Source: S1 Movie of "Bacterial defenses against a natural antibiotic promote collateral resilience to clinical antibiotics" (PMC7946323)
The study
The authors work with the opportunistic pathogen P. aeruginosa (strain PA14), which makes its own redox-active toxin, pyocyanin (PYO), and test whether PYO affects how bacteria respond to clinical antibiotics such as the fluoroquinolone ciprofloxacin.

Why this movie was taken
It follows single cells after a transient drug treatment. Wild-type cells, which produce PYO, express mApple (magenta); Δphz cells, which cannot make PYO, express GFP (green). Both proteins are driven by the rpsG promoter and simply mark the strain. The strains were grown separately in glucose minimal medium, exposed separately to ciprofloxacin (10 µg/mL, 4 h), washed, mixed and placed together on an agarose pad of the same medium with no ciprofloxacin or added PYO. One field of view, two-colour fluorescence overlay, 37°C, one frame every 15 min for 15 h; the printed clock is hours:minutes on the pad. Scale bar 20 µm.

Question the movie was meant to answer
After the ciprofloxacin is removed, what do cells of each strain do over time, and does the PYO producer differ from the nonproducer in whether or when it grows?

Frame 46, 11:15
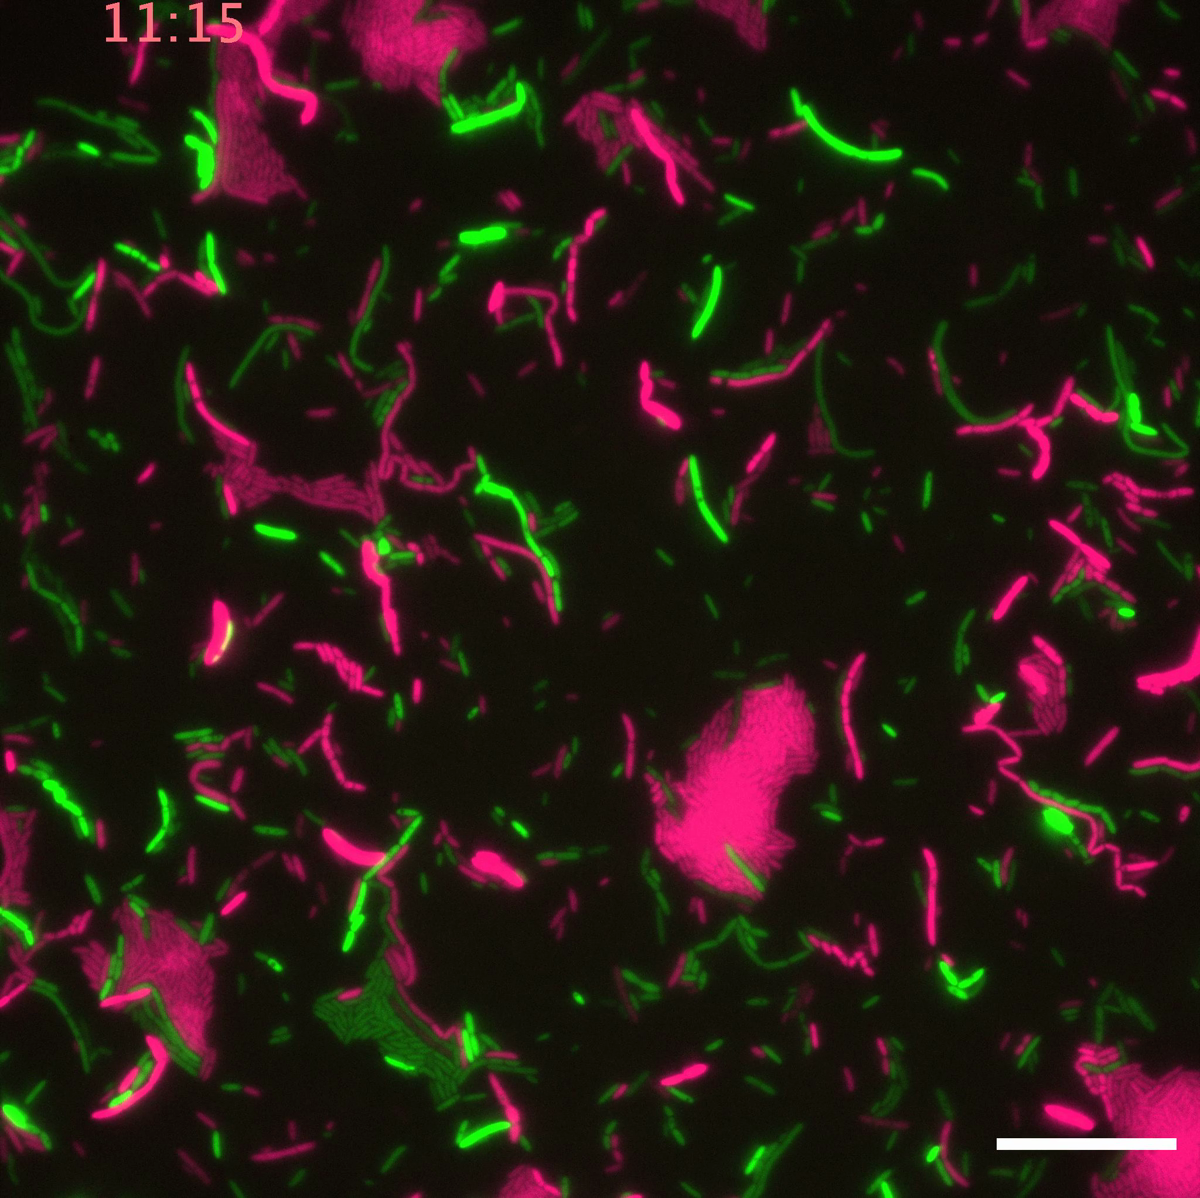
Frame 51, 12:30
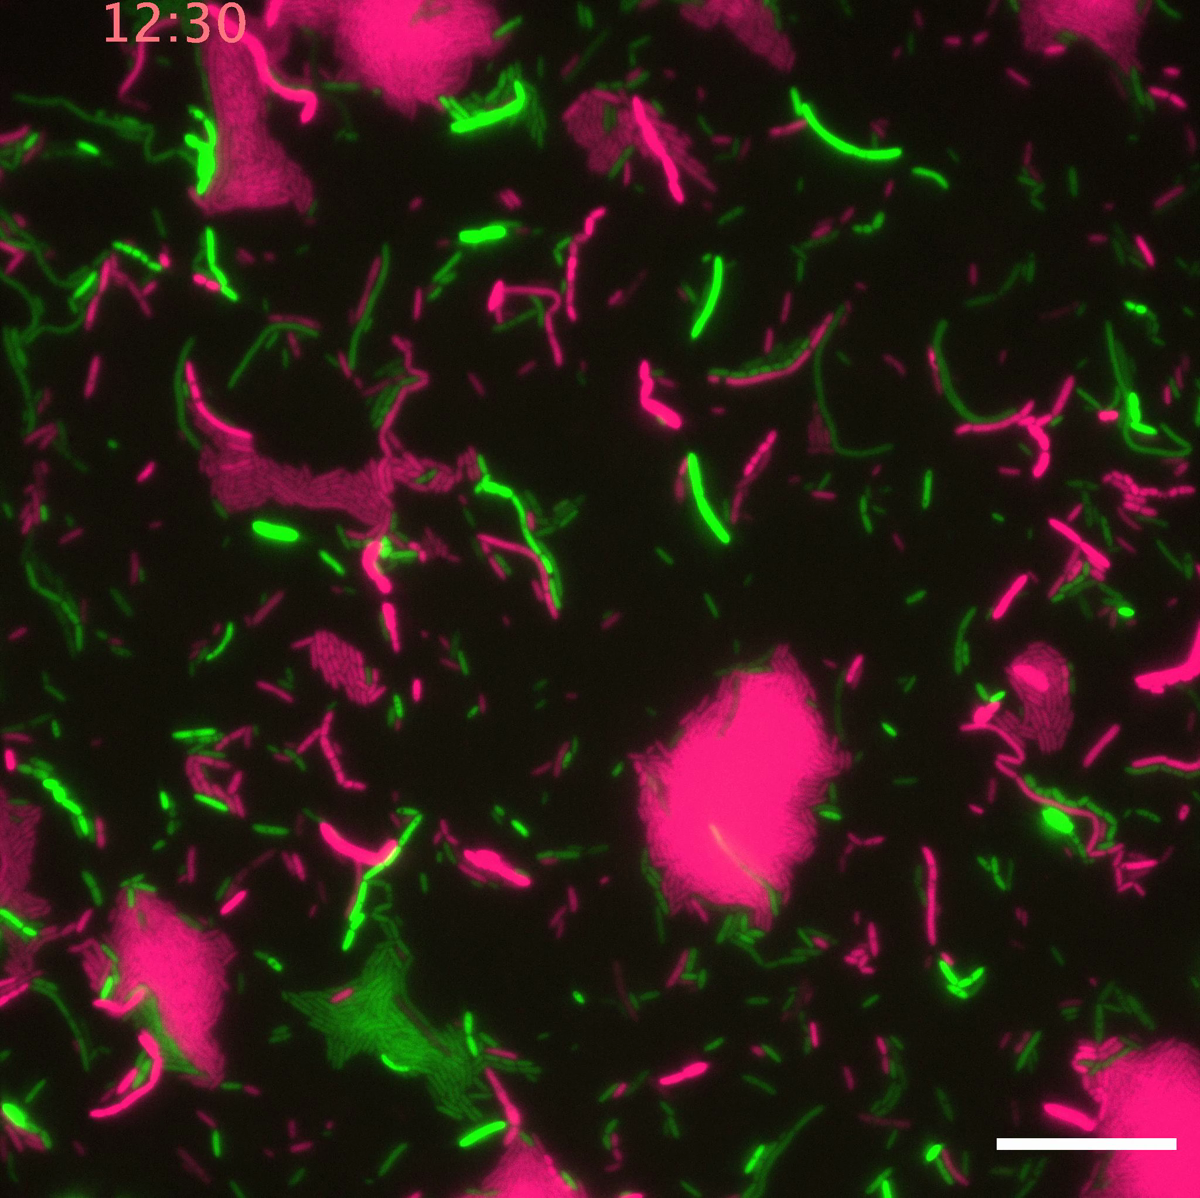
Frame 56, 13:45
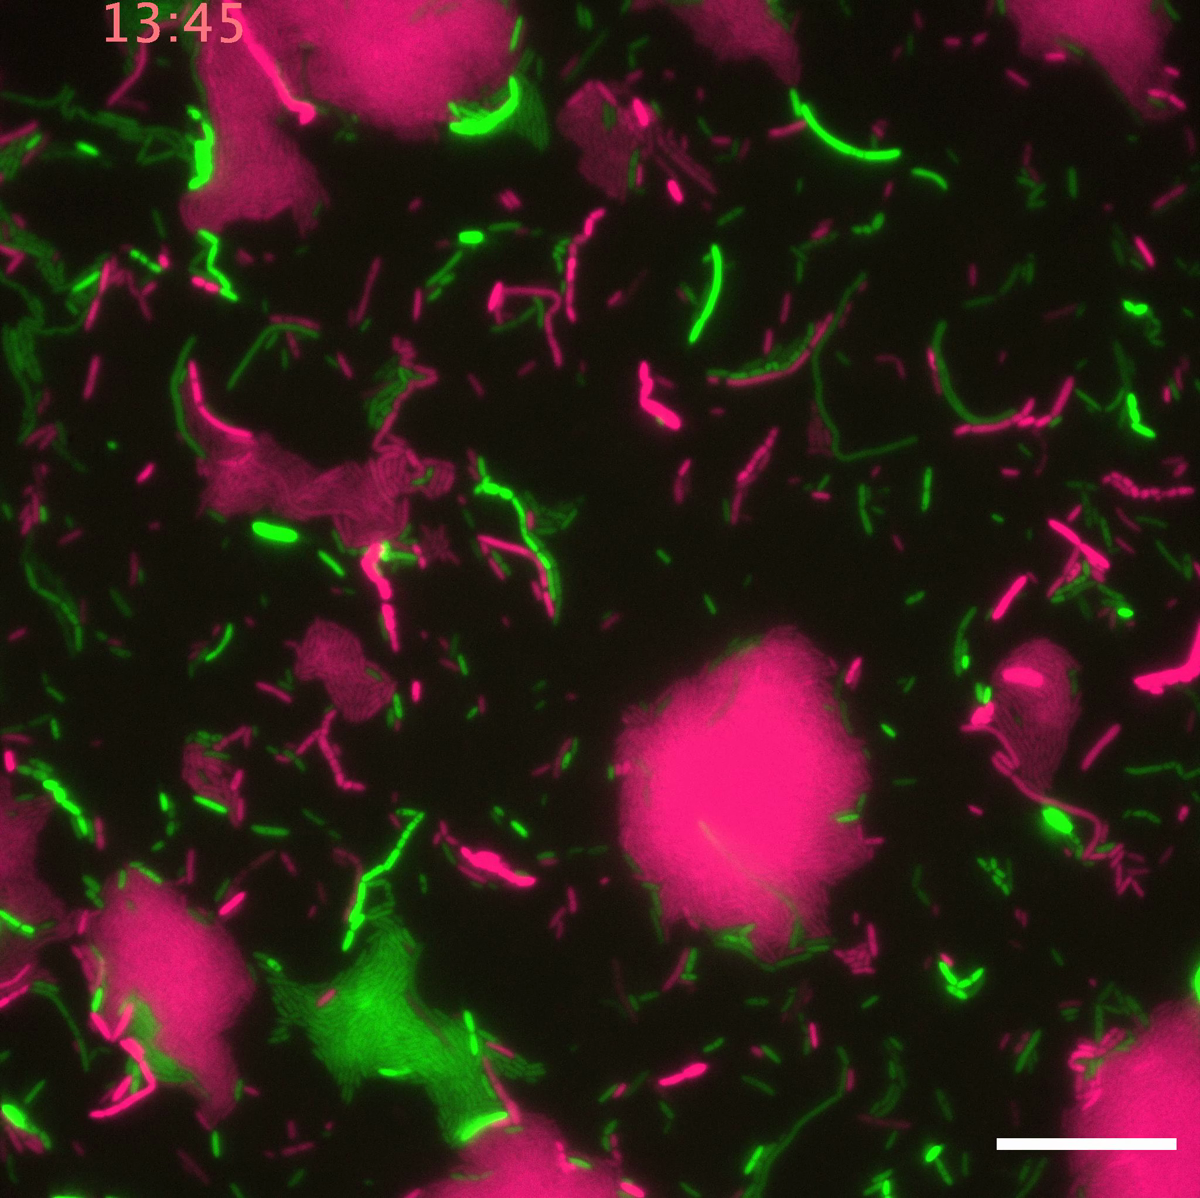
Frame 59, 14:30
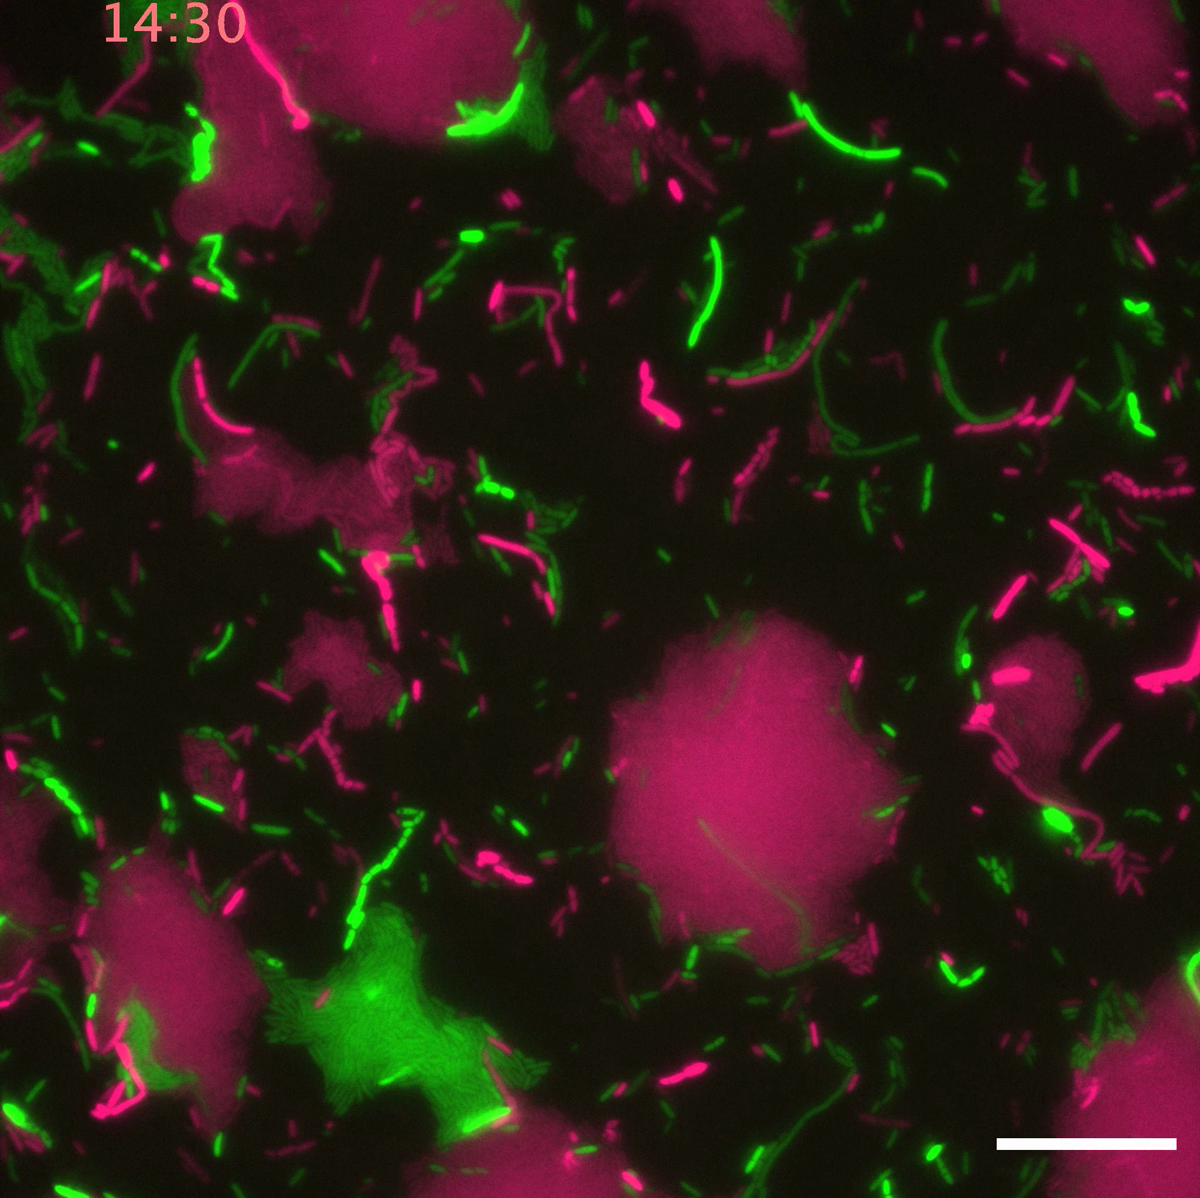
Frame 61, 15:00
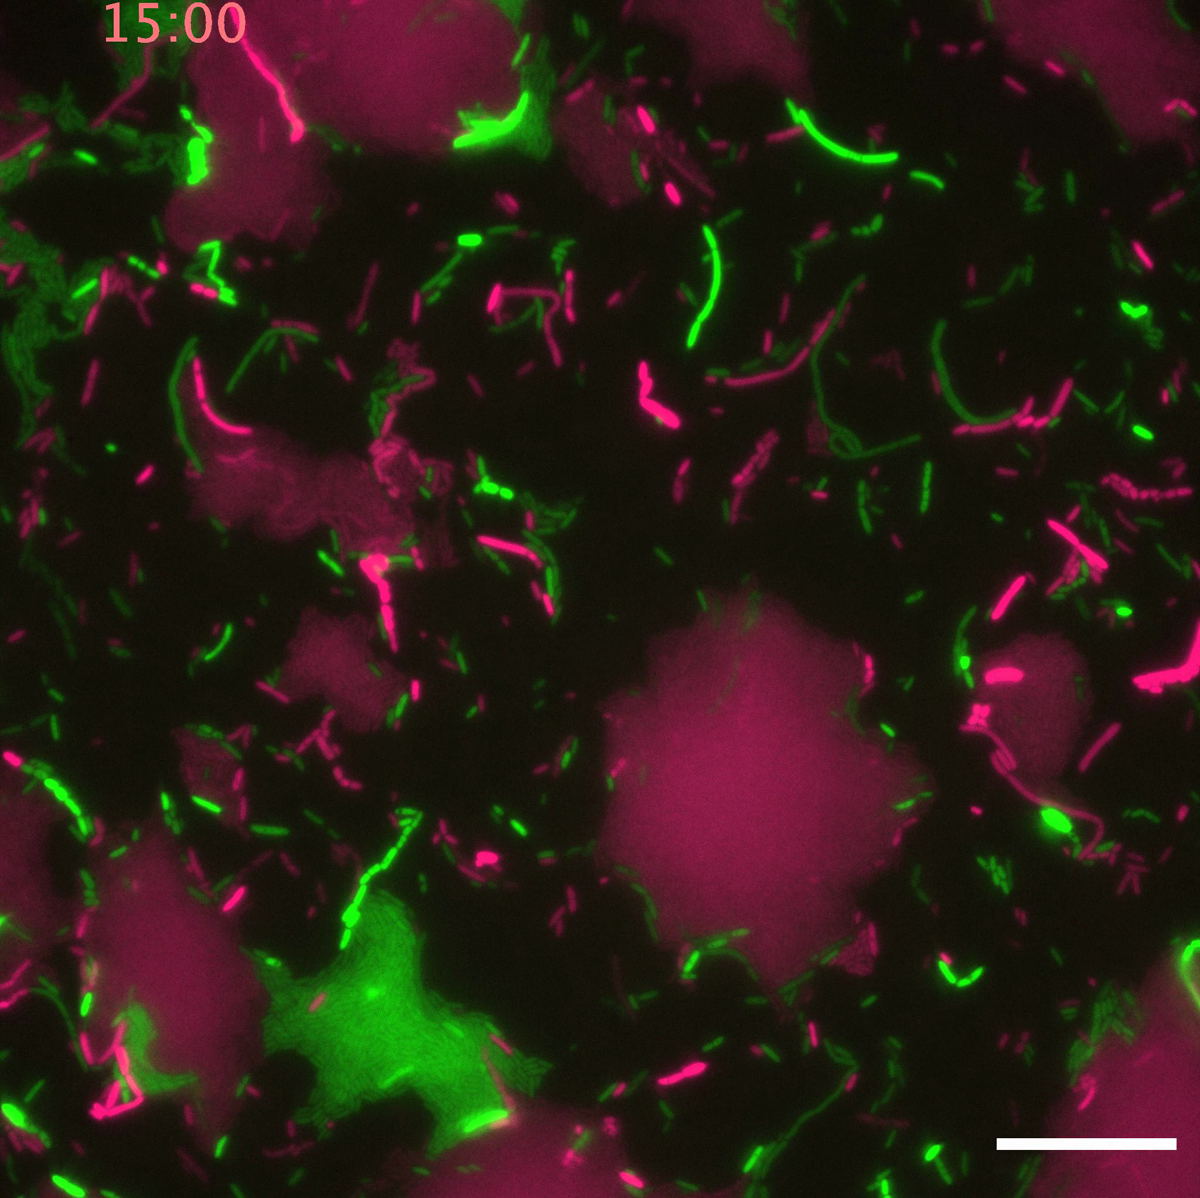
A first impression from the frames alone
Wild-type colonies lose mApple almost in synchrony, whatever their size or age, after brightening at different times. Frames: mApple rises asynchronously, in large colonies first (central from about 09:45, others later), as expected if it follows colony size or layering. The fall begins in nearly all wild-type colonies within about 30 minutes of 13:30, including thin young rafts, while the main Δphz colony stays GFP-bright and still spreads. A bright arrested wild-type cell inside the dimming right-hand raft stays bright, though display saturation could hide partial loss, and one isolated arrested wild-type rod nearby also seems to dim. Inference: a clock-like, field-wide trigger (oxygen depletion, acidification, accumulated PYO or its reduced form) acts together with cell state. Total mApple falls in the central colony, so dilution alone fails. Established: the two fluorophores differ in pH sensitivity, maturation and photophysics, so a marker artefact is a serious rival.

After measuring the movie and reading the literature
Most large red-marked colonies start dimming together
In the one movie available, eight of nine large red-marked colonies of pyocyanin-making bacteria begin a steady loss of red glow within the same 15-minute step about thirteen and a half hours into recovery, fastest where they are brightest, while one green-marked non-producer colony partly embedded in one of them keeps its green glow; the cause is untested.

What is untested comes first: this is one field, with strain and marker confounded, and no swap, raw intensity, oxygen, pH or pyocyanin measurement can be had from it. The cause is therefore inference.

After ciprofloxacin is removed, most cells stay arrested and a few found spreading colonies. The first reader saw wild-type (WT) colonies, marked with mApple, dim together. The timing largely holds for large colonies: 8 of 9 WT regions of at least 7,000 pixels begin a sustained fall at frame 55 or 56, 13:30-13:45. The ninth has no clear onset, three smaller regions start earlier, and 21 of all 35 red regions, many of them arrested filaments, never meet the rule. Peaks are looser, from 12:45 to 13:30 in unclipped regions, and clipping hides the start in the brightest two colonies.

"Whatever their size" does not hold for rate. Four large colonies lose total signal at 0.37-0.52 per hour, five thin or small rafts at 0.12-0.22, and loss rises with local brightness. One microcolony dims while its total stays level, as dilution would give. Large colonies lose total signal, and three of four still expand, so dilution alone fails there.

Lamp or bleaching effects are unlikely: stationary mApple cells (n=49) and GFP cells (n=41) both fall about 10%. Released mApple should have raised the background more than seen, which argues against lysis without excluding it.

The reader's cell-state claim is weaker than stated. Isolated arrested cells keep their signal, but two clipped cells in or touching colonies lose saturated area, and red spots inside WT footprints fall more than those outside, with wide scatter (n=12).

The best control is a single Δphz GFP colony partly embedded in the lower-left WT colony. It grows and brightens slightly, levelling off at the end, while WT beside it falls from 247 to 109. A shared optical loss is thus unlikely. GFP is not wholly unaffected: the main GFP colony's core dips and its gain halves from about 14:00, which suggests a shared growth transition.

I favour such a transition acting on a slow-maturing, pH- and light-sensitive marker. The nearest opened paper gives pKa 6.3 and 36 min maturation for an mApple derivative but shows no colony dimming.

Fig 2F prints the dim 15 h state; neither it nor the text describes a fall. The marker swap in S4 Fig ends at 12.5 h, before onset. Intensities from Δphz::mApple with Δphz::GFP+PYO, imaged to 15 h but plotted as area, would be the most direct existing test.

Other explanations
1. PYO-dependent or WT-specific change (PYO, its reduced form, or WT physiology lowers mApple or rpsG output). For: only WT shows strong dimming; red spots in WT footprints fall more than those outside (n=12, wide scatter). Against: no direct evidence for PYO; one embedded Δphz colony is spared, so the effect would have to be confined to WT cells or to mApple. Strain and marker fully confounded. About 20%.
2. Bleaching, lamp, display rescaling. Against: stationary mApple (n=49) and GFP (n=41) cells fall equally, about 10%. About 3%.
3. Defocus or thinning as colonies spread. For: texture becomes hazy in both colours. Against: integrated signal falls in 4 of 4 large colonies; arrested cells stay sharp. About 7%.
4. Lysis and mApple release. For: prior fluoroquinolone, hazy texture. Against: most colonies expand; field red drops about 11 million counts (7.7 per pixel) while the dimmest part of the field rises about 0.5. Release with escape or degradation not excluded. About 8%.
5. rpsG shut-off plus dilution alone. Fits the microcolony and perhaps thin rafts, not thick colonies. About 7% alone; a likely component.

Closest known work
Nearest opened: PMC12002091 (passages), fluorescent proteins for bacterial time-lapse: mApple loses 15% reversibly on first exposure; its derivative mLychee has pKa 6.3 and 36 min maturation. Same: marker properties that could make mApple signal depend on cell state or illumination. Differs: E. coli or purified protein, no colonies dimming together.
PMC9765510 (opened in passages): PA14 secretions, notably pyocyanin, quench optical oxygen sensors. Same: PA14 redox metabolites alter an optical readout. Differs: phosphorescent dyes, not a fluorescent protein.
Not opened: PMC10873284 (abstract), pyoverdin accumulation on growth arrest in P. fluorescens microcolonies; PMC7721944 (abstract), mApple-based metal sensor.
Left as new: the near-common onset and brightness-graded mApple loss in these PA14 colonies, in one field. Ten searches of a partial index found no such report.

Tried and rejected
Several first hand-placed ROIs missed the thin rafts; corrected in a check. The first box for the embedded bright cell let the cell move out, falsely suggesting a halving; a wider box gave 474 to 344 px. The set of clipped isolated cells had only three members, some of which vanished, so it was not used. Many GFP objects in a check move, shift or vanish and were not used as controls. The green filament below the central colony changes little and over a changing background (98th percentile 97 to 86, local median 37 to 26, frames 53-61). Saturated area of the top-left filament may reflect a change of width or lysis, not dimming. The first script failed on an import. Independent classification of growing regions was not done.

